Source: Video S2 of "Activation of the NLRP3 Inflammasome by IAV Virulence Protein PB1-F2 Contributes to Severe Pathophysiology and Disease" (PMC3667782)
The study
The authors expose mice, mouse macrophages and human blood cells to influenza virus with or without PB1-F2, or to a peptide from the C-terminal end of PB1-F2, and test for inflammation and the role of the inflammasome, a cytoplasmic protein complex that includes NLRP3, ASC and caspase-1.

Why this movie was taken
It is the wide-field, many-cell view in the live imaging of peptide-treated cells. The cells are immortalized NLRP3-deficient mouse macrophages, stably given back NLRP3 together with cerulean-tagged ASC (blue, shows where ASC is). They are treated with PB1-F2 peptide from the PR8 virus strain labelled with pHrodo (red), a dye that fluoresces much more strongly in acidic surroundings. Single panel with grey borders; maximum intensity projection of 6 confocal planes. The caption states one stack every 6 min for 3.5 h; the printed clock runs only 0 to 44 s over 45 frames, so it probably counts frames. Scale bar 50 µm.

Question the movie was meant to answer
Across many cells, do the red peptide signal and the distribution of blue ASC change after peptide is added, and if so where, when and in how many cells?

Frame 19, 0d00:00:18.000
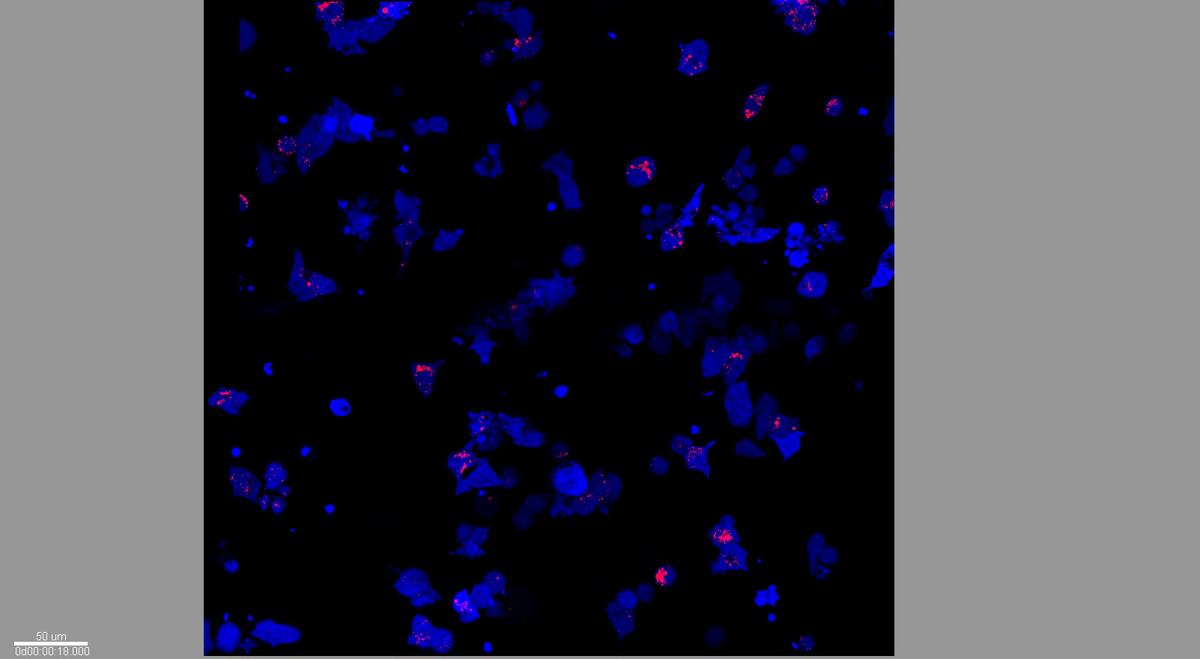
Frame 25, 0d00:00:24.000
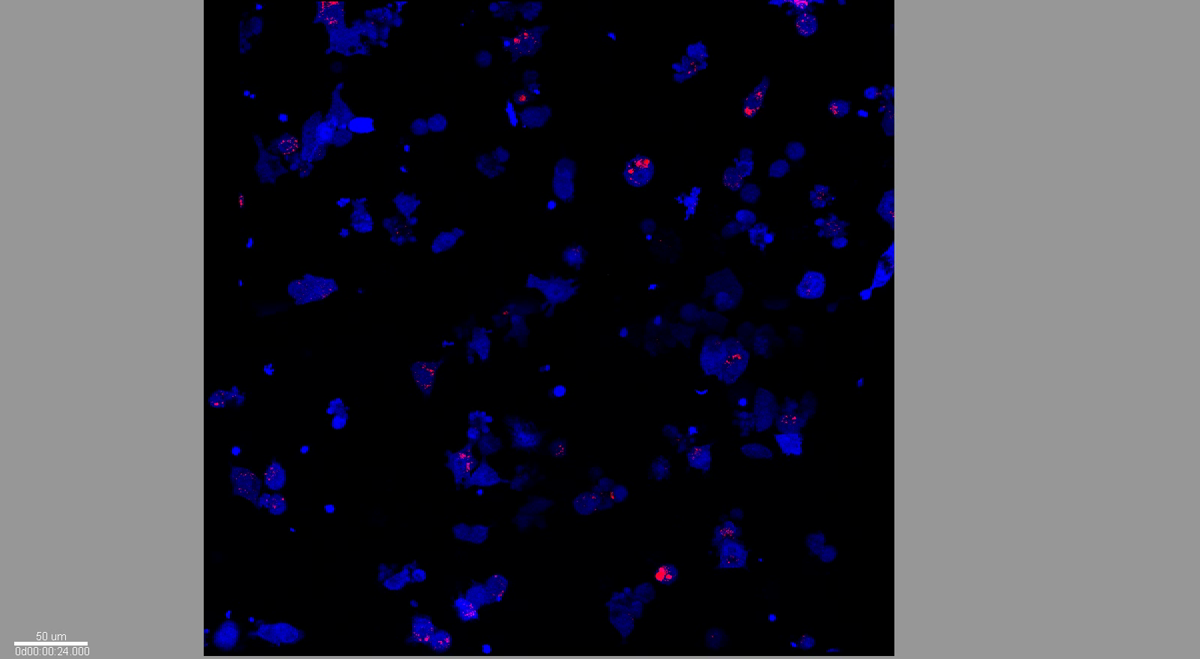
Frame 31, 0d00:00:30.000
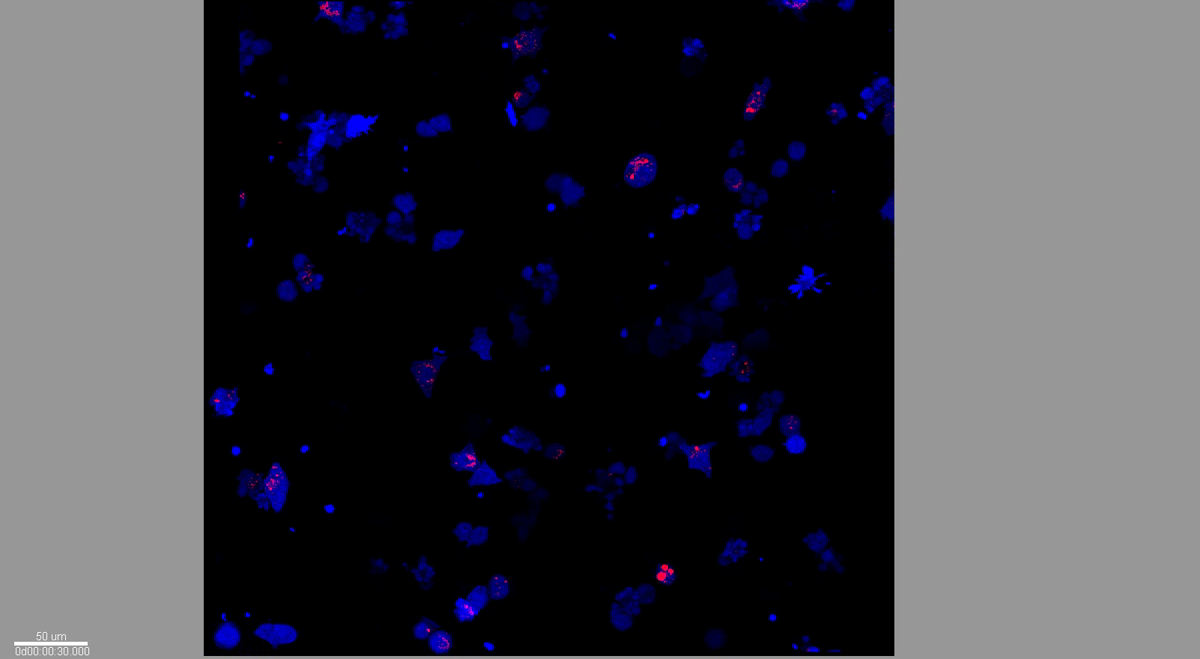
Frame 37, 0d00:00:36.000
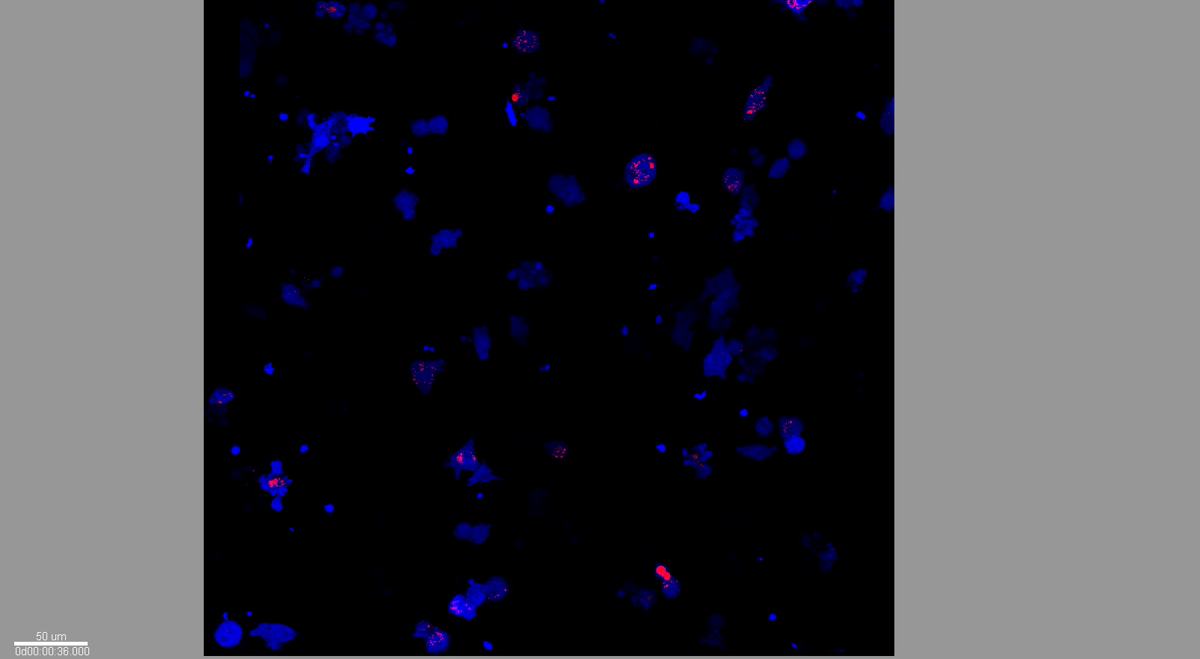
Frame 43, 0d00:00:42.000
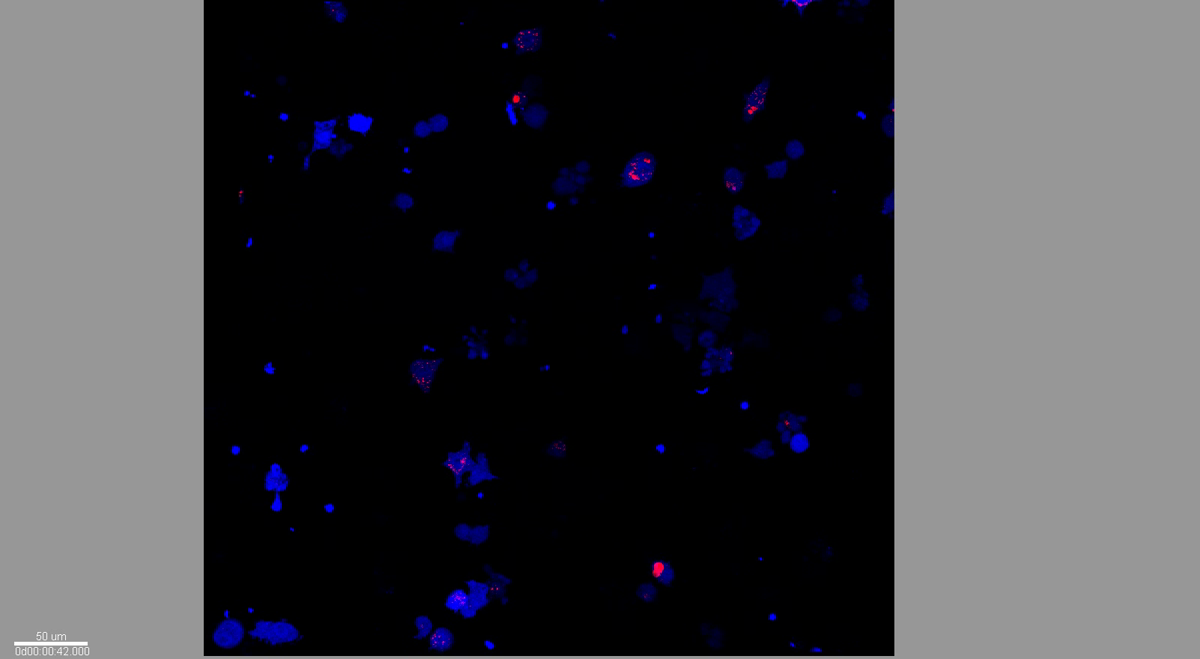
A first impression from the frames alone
Several macrophages lose visible acidic peptide while still spread, then break into lobes stacks later. Frames: the upper-left cell carries many puncta around frames 9-17, shows almost none by about frame 22, stays spread, and lobes around frames 29-31. The lower cell of the pair is smooth and spread with almost no puncta at frames 27-28, then lobed at frame 29. The cell right of centre is reduced to a few edge puncta well before it lobes around frames 41-42. The notes describe puncta lost before ASC in cells that were already lobed; here the loss comes before any visible breakdown. The bright puncta in other cells argue against uniform bleaching. Established knowledge: lysosomal permeabilization or failed proton pumping dims pHrodo, and lysosomal leakage can feed BAX/BAK-dependent death. Inference: de-acidification may be an early step of the lobing route with a lag of several stacks, whereas the draining route condenses ASC first. Peptide degradation, recycling or movement out of the planes could also dim puncta. A star-shaped neighbour kept its puncta until it lobed around frame 36, so the order is not universal.

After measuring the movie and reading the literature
Peptide glow often fades before macrophages break up
Macrophages that had swallowed glowing viral peptide had usually dimmed more than longer-lived neighbours before breaking into lobes, but only 2 of 15 went nearly dark while still spread, one persisting cell dimmed as much, and some cells broke up with no visible peptide.

The question is whether a macrophage's acidic peptide vesicles go dark while it still looks healthy, and whether that foretells lobed breakup. The deciding tests, a pH-insensitive peptide label and a death reporter, are absent from these movies, so cause stays untested.

One of three named cells behaves as claimed. The lower cell of the stacked pair dims from about frame 14 to about 1% of peak, stays spread, and lobes at frame 29, with faint puncta left at high gain. The upper-left example is two overlapping cells whose puncta shrink, then gather and brighten as one lobes. The cell right of centre lay against a brighter neighbour that lobed still glowing; its own weaker red did fade long before it lobed.

A wider count gives a trend, not a rule. In 15 loaded cells that lobed, red just before lobing was a median 0.32 of peak, against 0.67-0.74 in persisting cells at the same frames. Five stacks earlier the gap was weaker, 9 of 12 below their match. Dropping my labels and using 39 automatic red sites, early dimming still went with later loss of the cell at small radii, but not significantly at the largest radius at frames 20-22. Nearly dark while spread occurred in only 2 of 15, and deep loss was not significantly commoner in lobers than in persisters (Fisher p 0.11-0.39). One persister dimmed to about a fifth and was intact at frame 44. Two cells lobed with no detected peptide. Uniform bleaching is excluded.

Video S1 agrees: of five loaded cells, one darkened before breakup, four kept puncta until they lobed, collapsed or disappeared, and others lobed with no evident puncta. Video S3 cannot test it.

I read dimming as a graded companion of decline (inference, about 55%). Early vesicle leakage as a cause gets about 15%.

The source paper describes only the rise of red and then specks; Fig 4A shows a lobed cell keeping its puncta, and Fig S2 is fixed cells. The nearest known result I opened is loss of lysosomal acidification upstream of macrophage apoptosis with pneumococci (PMC4196231); chemical lysosome rupture gives the same order in MCF-7 cells (PMC4979493), and PR8 peptide acts on mitochondria through BAK/BAX (PMC2908617). What is left as new is small: a quantified, partial link between PB1-F2 peptide dimming and later lobing.

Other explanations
R1, vesicle leakage or pump failure as an early CAUSAL step of lobing (about 15%). For: lower pair cell, cell 30, S1 lower-left cell; known order in other macrophage deaths. Against: 13/15 lobers are not nearly dark while spread; 4/5 loaded S1 cells keep puncta to the end; two S2 cells lobe with no detected peptide; persister 4 dims to about 0.2; cell A regains signal. Cause untested.
R2, peptide degradation, recycling or dye loss unrelated to death (about 15%). For: gradual decline also in persisters 4, 9, 12. Against: does not by itself predict the lober/persister gap.
R3, overlap, focus, threshold or unblinded labels as the whole explanation (about 13%). For: overlap explains cell A's reading and much of cell C; the gap depends on ROI radius. Against: unlabelled analysis at radius 14 and 18 (f24) and blue normalisation still show it.
R4, bleaching (<3%). Against: four cells keep 0.62-1.30 of early peak at f44.

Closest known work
Nearest opened: PMC4196231 (passages): in human macrophages with pneumococci, loss of lysosomal acidification marks lysosomal permeabilization upstream of mitochondrial apoptosis, independent of NLRP3/ASC. Same: acid loss before macrophage apoptosis. Differs: bacteria, acridine orange by flow cytometry, no single-cell lag.
PMC4979493 (opened, passages): MCF-7 cells with chemically ruptured lysosomes lose LysoTracker puncta before swelling and rupture. Same imaging logic; not macrophages.
PMC2908617 (opened, passages): PR8 C-terminal peptide releases cytochrome c through BAK/BAX; death in A549 and RAW264.7 at 1 h read as necrosis (AnnexinV+PI+). Same peptide family; no lysosome observation in the passages read.
PMC3029254 (abstract only): lysosomal permeabilization and cathepsin D before macrophage apoptosis.
PMC2886074 (abstract only): PB1-F2 forms ion channels in bilayers.
Left as new: only that PR8 PB1-F2 peptide signal dims further in cells that will lobe, with a few (2/15, 1/5) nearly dark beforehand.

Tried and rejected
- Uniform bleaching: rejected.
- ROI drift, focus or ASC loss as sole cause: gap remains with tracked and 1.25x ROIs and after division by blue.
- "Puncta always vanish first": rejected, 11/15 at or above 20% until the stack before.
- Four strict cases by trace: cut to two after viewing every frame f12-33; cell 11 still punctate, cell 37 rounded with puncta.
- "Lobing needs peptide loss": not supported, cells a and d.
- Rebound in the upper pair cell (2.2x) vanished when onset moved one frame (about 1.0x); not used.
- Fixed-frame tests weaken without cell 0 (f20 p 0.031 to 0.068; a check: f24 0.027 to 0.064), and unlabelled tests at radius 22 are non-significant at f20-22.
- Not possible here: pH-independent label, galectin-3, caspase, bafilomycin, blinded scoring by a second person.
- Limits: labels set by eye with red visible; frames and neighbouring cells not independent; many nominal p-values uncorrected; cell 30 lay against loaded neighbours, so some of its early red may not be its own.
- Two searches for live silica-leakage work found no direct equivalent.

